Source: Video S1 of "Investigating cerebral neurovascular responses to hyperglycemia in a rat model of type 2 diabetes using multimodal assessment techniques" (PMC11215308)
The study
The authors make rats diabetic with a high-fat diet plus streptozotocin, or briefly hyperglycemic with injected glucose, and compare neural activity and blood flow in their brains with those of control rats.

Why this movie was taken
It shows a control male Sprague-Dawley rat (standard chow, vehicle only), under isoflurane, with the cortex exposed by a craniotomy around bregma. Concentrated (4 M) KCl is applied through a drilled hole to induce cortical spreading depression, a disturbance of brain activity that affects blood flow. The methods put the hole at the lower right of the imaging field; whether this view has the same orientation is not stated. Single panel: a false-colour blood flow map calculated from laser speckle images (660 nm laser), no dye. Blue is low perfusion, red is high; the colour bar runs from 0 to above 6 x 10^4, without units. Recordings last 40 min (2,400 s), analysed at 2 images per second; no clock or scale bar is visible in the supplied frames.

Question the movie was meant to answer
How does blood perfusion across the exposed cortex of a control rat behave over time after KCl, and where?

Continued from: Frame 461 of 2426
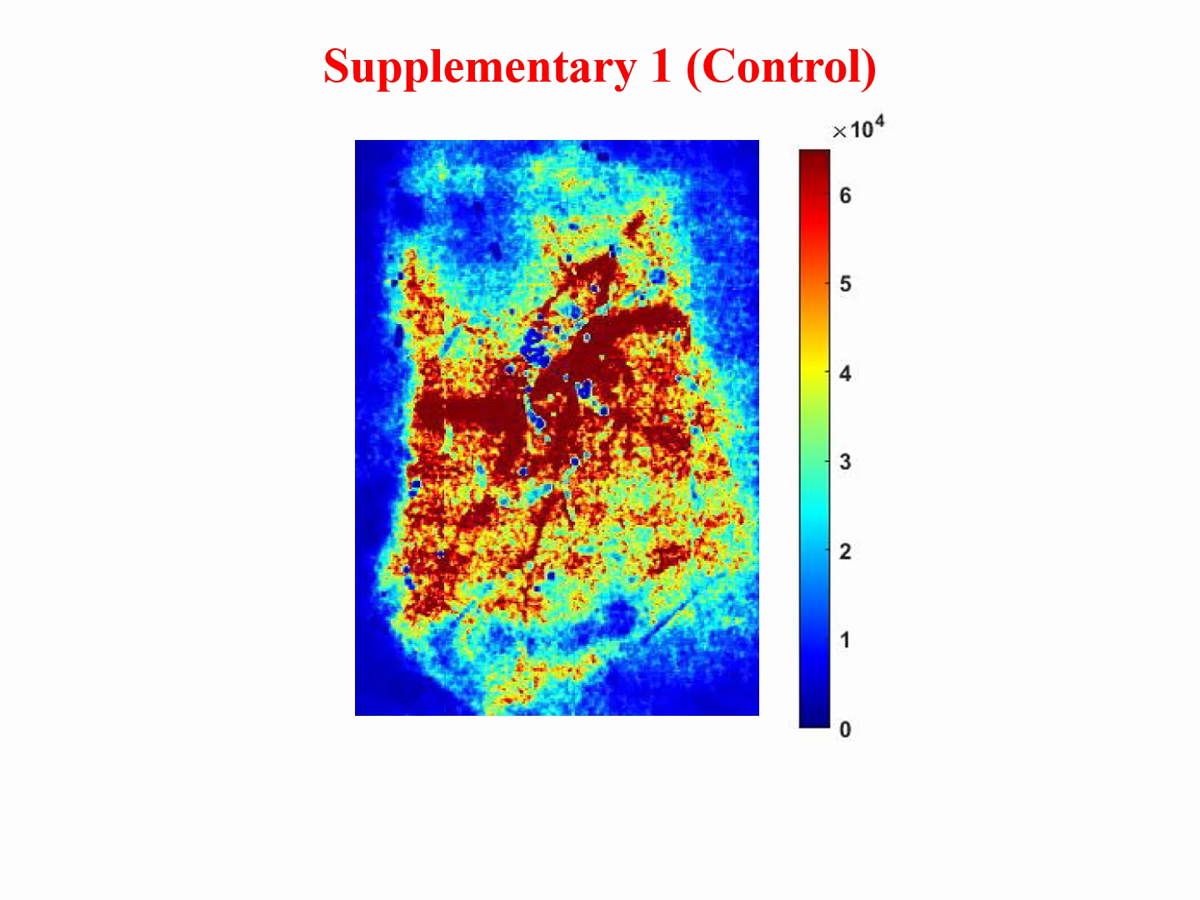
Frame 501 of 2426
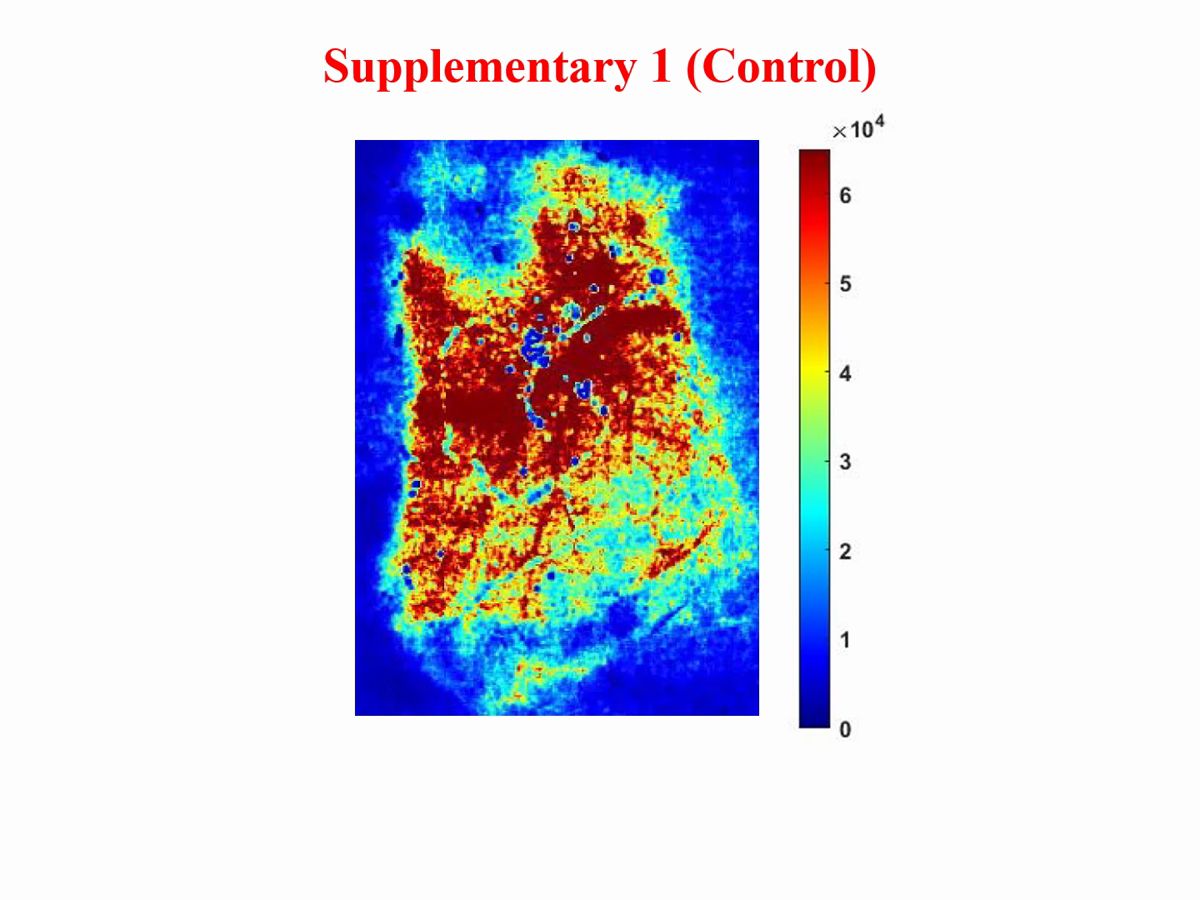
The second surge is travelling the same way as the first: it fades on the short vessel's side while still building beyond the main vessel. Over about 40 s, tissue beyond that vessel rises from about 3–5 to 5–6 × 10⁴ or higher, mostly in the first 20 s, and the far end follows to about 4–6. Meanwhile cortex near the short vessel peaks almost at once and falls from about 4–5 to 2.5–3.5, and the opposite lower cortex stays high. Rise, peak and fade now share one order away from the short vessel's side, so repeated depolarisation from the same KCl source is the likeliest cause.

Arterioles there are probably regaining tone as K⁺ is cleared, while newly recruited tissue dilates. The short vessel regains a fast-flow line as its surroundings fade, perhaps carrying venous drainage or giving better speckle estimates.

The low-signal margins dim again late, so a small pressure or optical component remains possible, but it cannot explain opposite changes across the cortex. The far-end patch again stays low, consistent with an obstructed view or unresponsive tissue.

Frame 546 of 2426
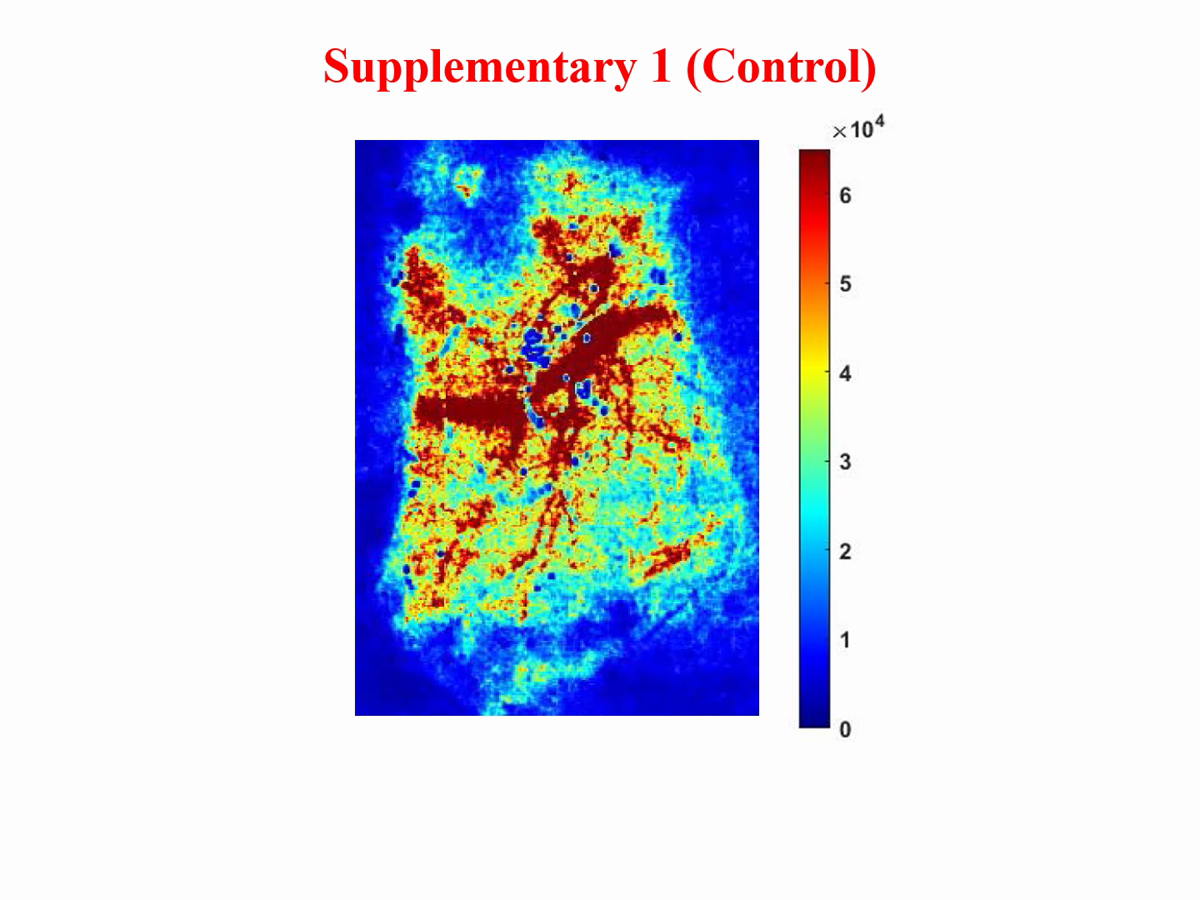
The second surge is now ending as the first did, with recovery spreading from the lower cortex to the tissue around and beyond the main vessel. Over about 45 s, the opposite lower cortex drops from about 5–6 to 3.5–4.5 × 10⁴, gently at first and mostly in the last 15 s. Tissue around and beyond the main vessel holds its peak longer, then falls quickly in that same last stretch, to about 4–5. High patches last at the opposite far corner and the central far end, the late-holding areas last time too. The short vessel's side, already recovered, changes little, so falling pressure alone is unlikely. Local arterioles probably regain tone as pumps clear K⁺ and dilators dissipate.

Side branches re-emerge as fast-flow lines while a low-reading track beside the main vessel disappears, again favouring failed estimates in saturated flow over constriction, though a relaxing vessel is possible. No low-flow phase is apparent yet. The far-end patch mostly stays low, but a small spot inside it climbs late, so any obstruction there may be incomplete or shifting.

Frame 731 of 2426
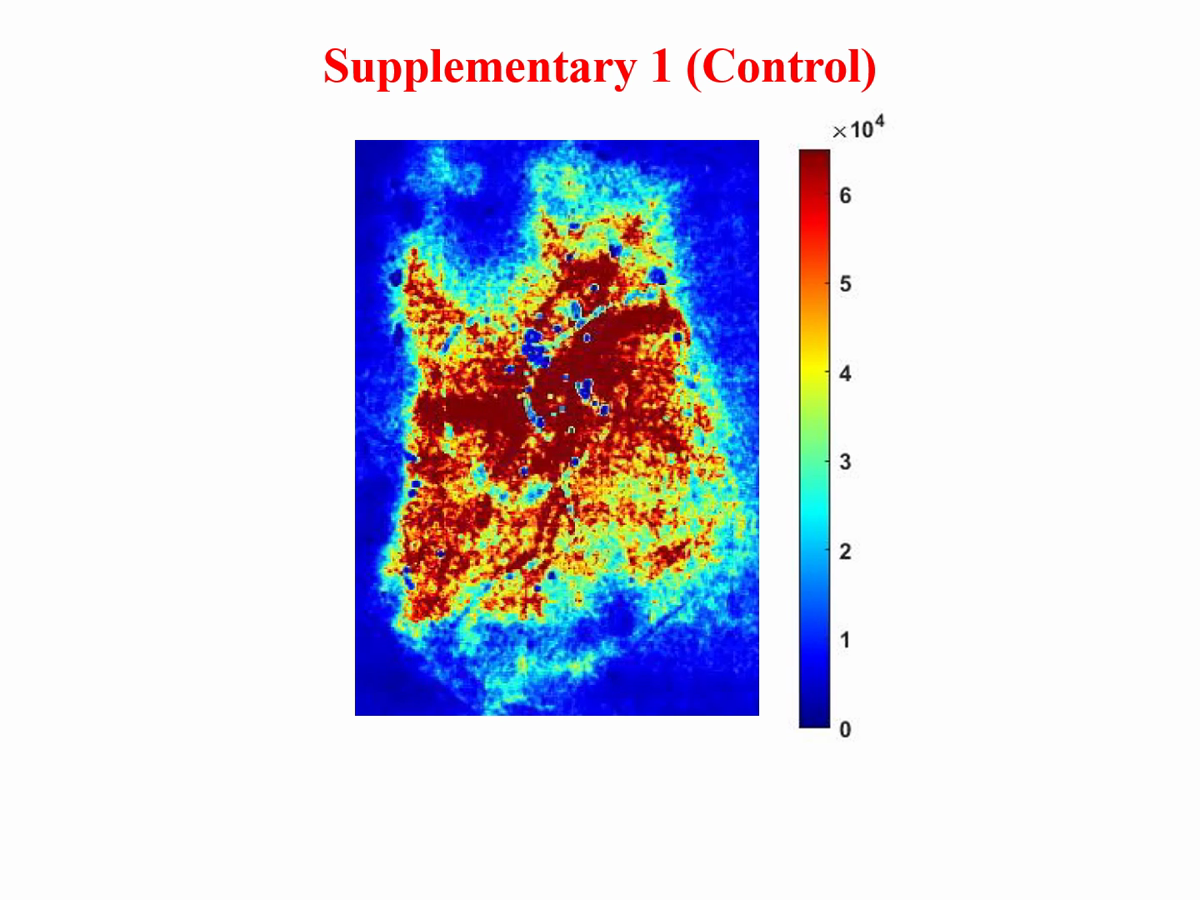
The cortex finishes drawing down the second surge, then launches a third, probably because residual KCl has triggered another depolarisation. For the first 90 s or so, tissue beyond the main vessel falls from about 4–5 to 3–4 × 10⁴ and side branches sharpen as arterioles regain tone. That floor is higher than before the second surge, so some dilation is carried over and prolonged low flow is still missing.

The decline then deepens only in the lower cortex on the short vessel's side, by about 15%, with the short vessel down by a fifth, to about 2.5, while cortex beyond the main vessel hardly moves. A local dip just before a surge again suggests brief constriction at the start of a new wave.

In roughly the last minute, flow rises beside the short vessel, in the middle of the lower cortex and just below the main vessel, then around that vessel and across the opposite lower cortex, and finally beyond it, to 5–6 or higher. The short vessel's side reaches about 3.5–4.5 early and then barely gains, and the far end lags. The wave evidently starts on the same side.

This surge comes about 4 min after the second, against about 6 min before, so neurons have evidently regained excitability by then.

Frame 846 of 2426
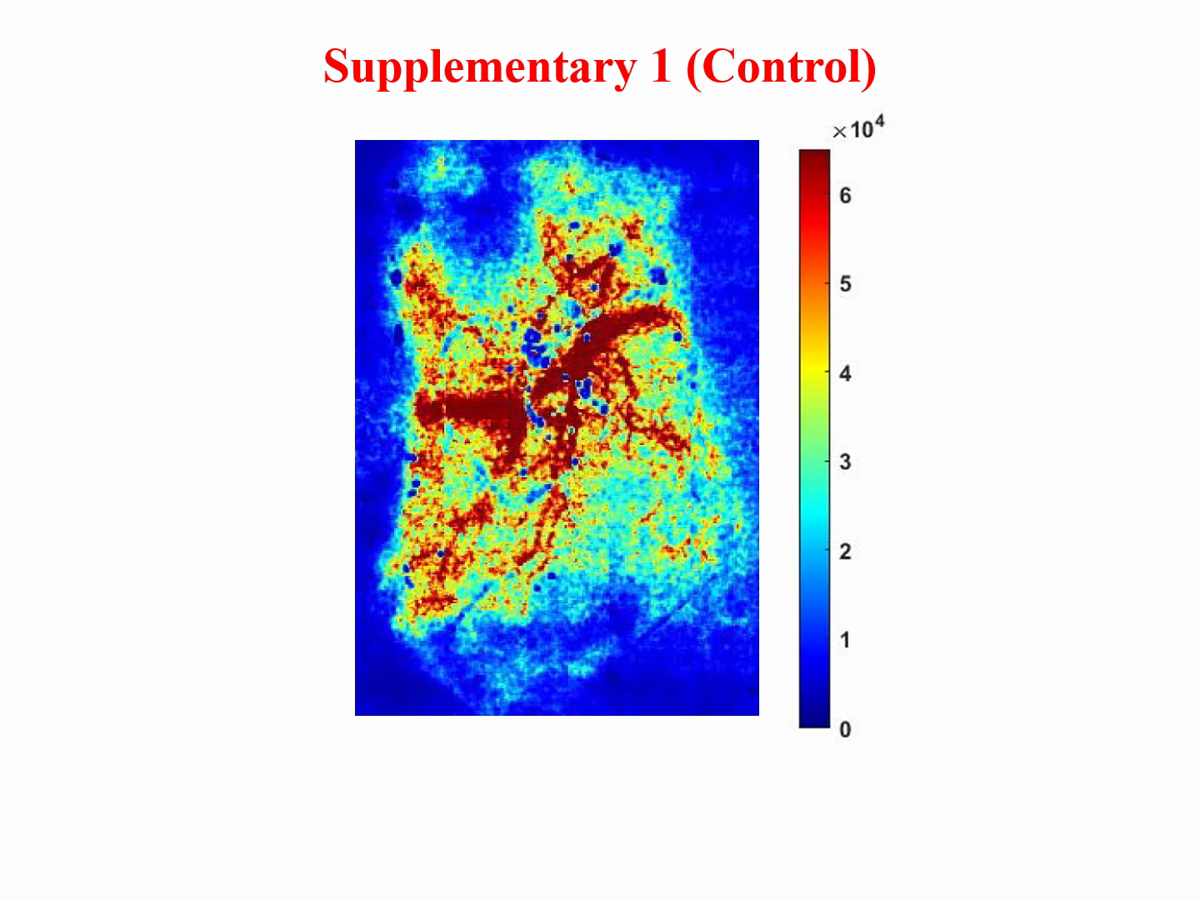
The third surge runs its full course here, again reaching the far end last and fading first on the short vessel's side. Over roughly the first 40 s, tissue beyond the main vessel rises to 5–6 × 10⁴ or higher, and the far end follows to about 4–6, nearly a minute after the surge began near the short vessel. By then the short vessel's side and nearby cortex below the main vessel are already declining. A third repeat of this order makes recurrent depolarisation from the same KCl source more likely than a pressure swing.

Recovery then spreads, fastest in the middle of the interval, as arterioles probably regain tone. Most tissue eases to about 3–5, and the short vessel's side to 2.5–3. Typical tissue is still about half as high again as in the first frame, so the cortex is carrying residual hyperaemia rather than entering low flow; the opposite lower cortex and far corner hold high patches longest.

The short vessel keeps a fast-flow line through the peak, then loses much of it as its surroundings fade. That favours a real rise in vessel flow over the improved speckle estimates suggested earlier.

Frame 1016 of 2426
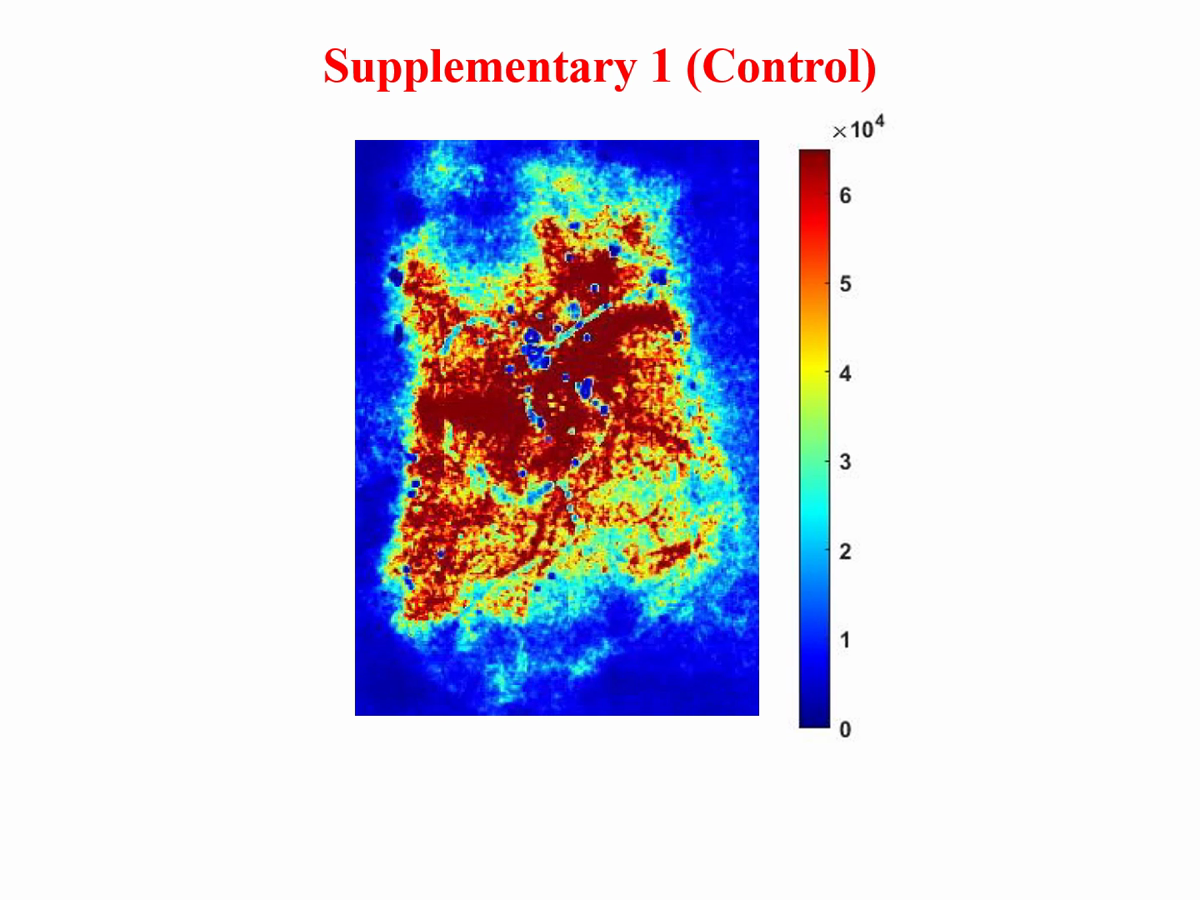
The cortex finishes recovering from the third surge, then launches a fourth, probably as residual KCl triggers another depolarisation. For about the first minute flow eases further, and in the lower cortex it dips: from the short vessel across toward the opposite lower corner, tissue loses up to a sixth or so and the short vessel's line nearly vanishes, while cortex beyond the main vessel changes little. As before the second and third surges, this local dip comes just ahead of the rise, fitting brief arteriolar constriction as a wave sets out. The surges now come roughly 4 min apart, suggesting that the time neurons need to restore ion gradients and excitability helps set the rhythm.

Flow first rises around the short vessel, whose fast-flow line returns, in the middle of the lower cortex and just below the main vessel, all within about 10 s. In the last minute or so, high flow spreads through the lower cortex and then crosses the main vessel, reaching 6 × 10⁴ or higher, while the far end lags. The wave thus again starts on the short vessel's side; the early rise beside the main vessel could reflect dilation conducted ahead of it.

The short vessel strengthens while its surroundings also rise, supporting a real flow increase. Low-reading tracks sharpen again beside saturated tissue; arterial constriction and failed speckle estimates both remain possible.

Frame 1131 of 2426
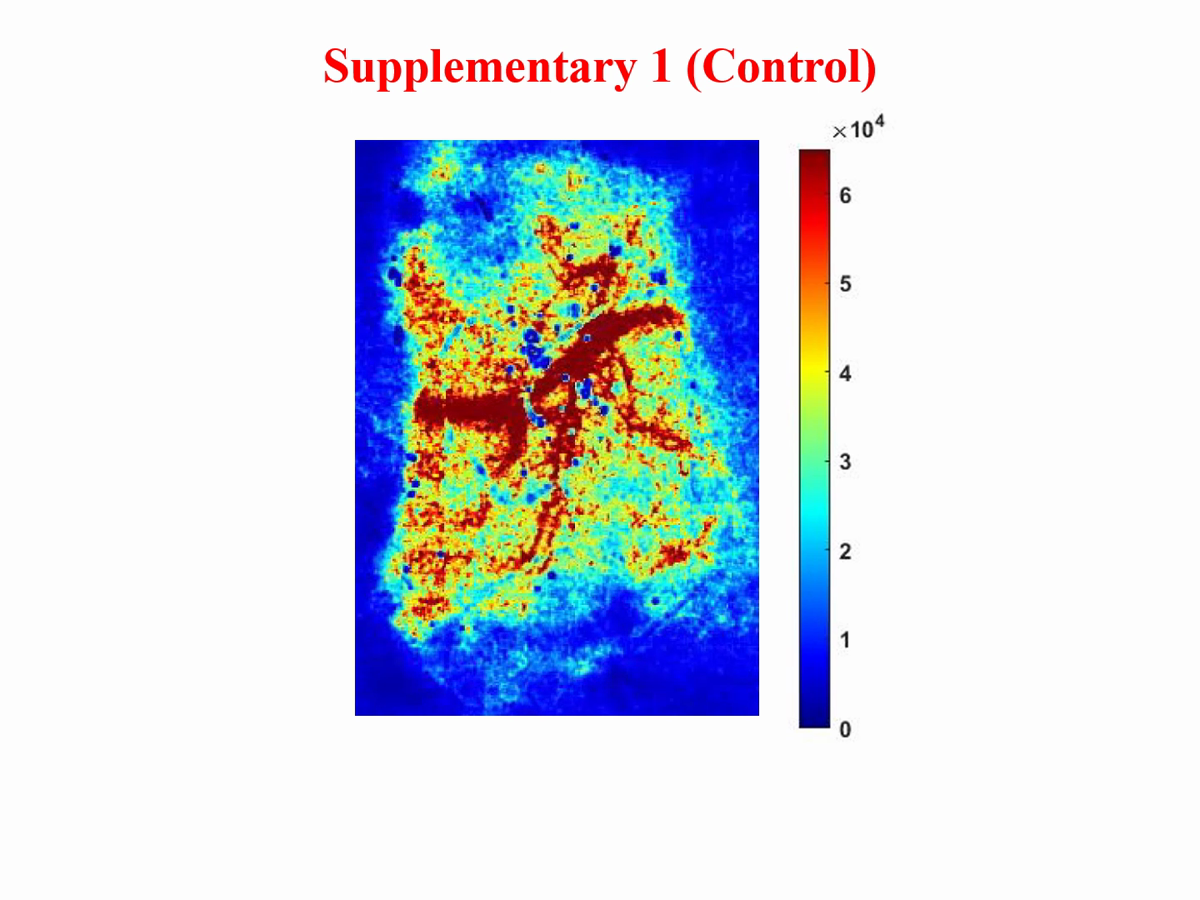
The fourth surge crests beyond the main vessel and then subsides, as recovery again sweeps in from the short vessel's side. In the first 20 s or so, tissue beyond the main vessel climbs further above 6 × 10⁴ and the far end follows to about 4–5, while the short vessel's side stays near 3–4. Tissue around and below the main vessel then fades, fastest over the next 40 s, before the decline slows. Arterioles probably regain tone as ion pumps clear K⁺, leaving most tissue at about 3–4.5, with the opposite side holding the highest patches.

The short vessel's side settles near 2.5–3.5, so no prolonged low flow is evident. Its vessel keeps a fast-flow line this time, perhaps still draining recovering tissue.

The low-reading tracks near the main vessel outlast the saturation around them and fade only gradually. That gives arterial constriction, later relaxing, somewhat more weight than earlier notes allowed, although failed estimates beside bright flow remain possible.

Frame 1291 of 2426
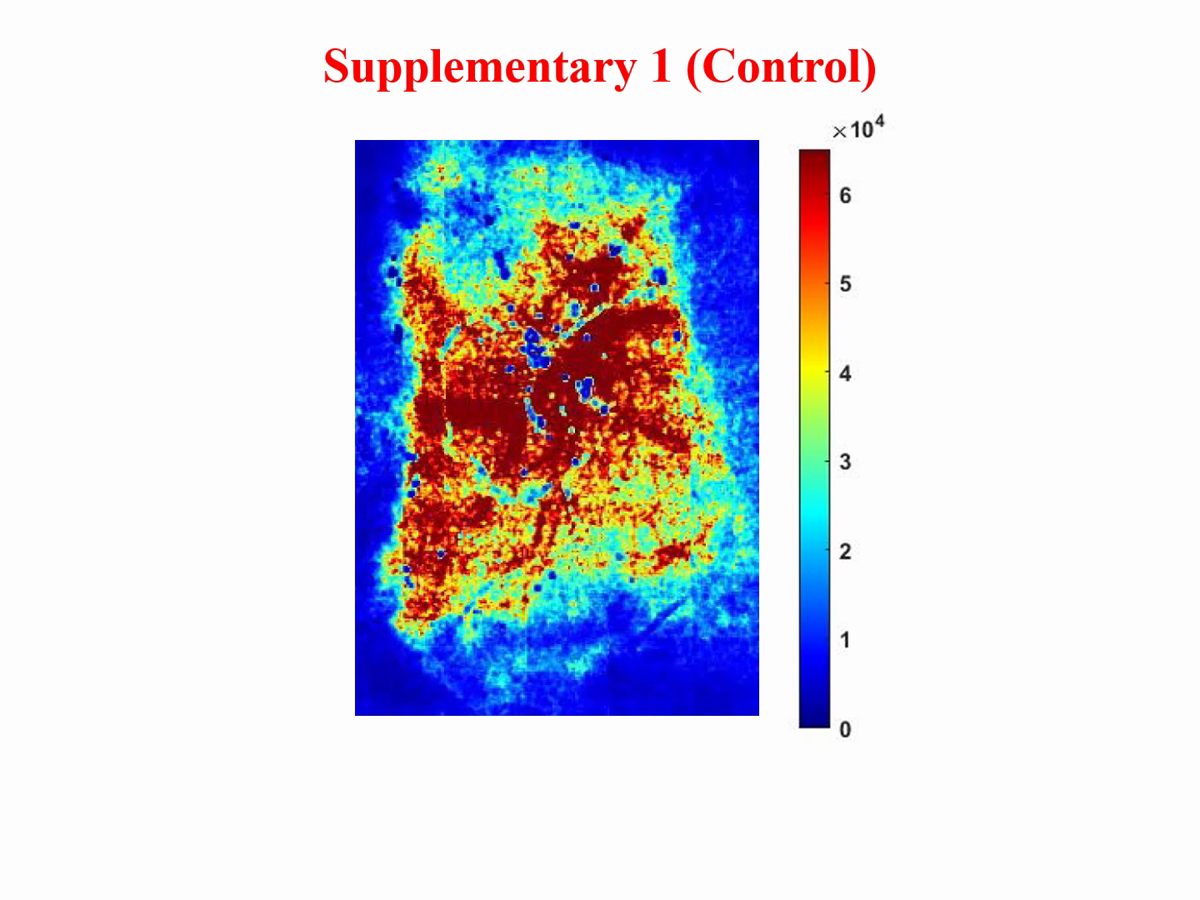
The cortex finishes recovering from the fourth surge, then launches a fifth, probably because KCl still in the hole triggers another depolarisation. The gap is again roughly 4.5 min if time runs evenly, so the interval has changed little since the second surge, in keeping with a rhythm set partly by how fast neurons and astrocytes restore ion gradients.

For about 80 s flow drifts down, but the resting floor around and beyond the main vessel is now the highest so far, near 4–5 × 10⁴, so arterioles there stay partly dilated and prolonged low flow is still missing. In the last 40 s of that decline only the lower cortex dips, by about a sixth to a fifth, along with the short vessel and a lower vessel branch, while tissue beyond the main vessel holds. This local dip, seen before each recent surge, is probably the brief constriction that leads a wave; loss of venous drainage alone would not explain its timing.

Flow then rises beside the short vessel and in the lower cortex, next below the main vessel, and over the next 50 s or so crosses it and spreads along the opposite side as arterioles probably dilate strongly. The short vessel's side reaches only about 3.5–4.5 and the far end still lags, repeating earlier surges.

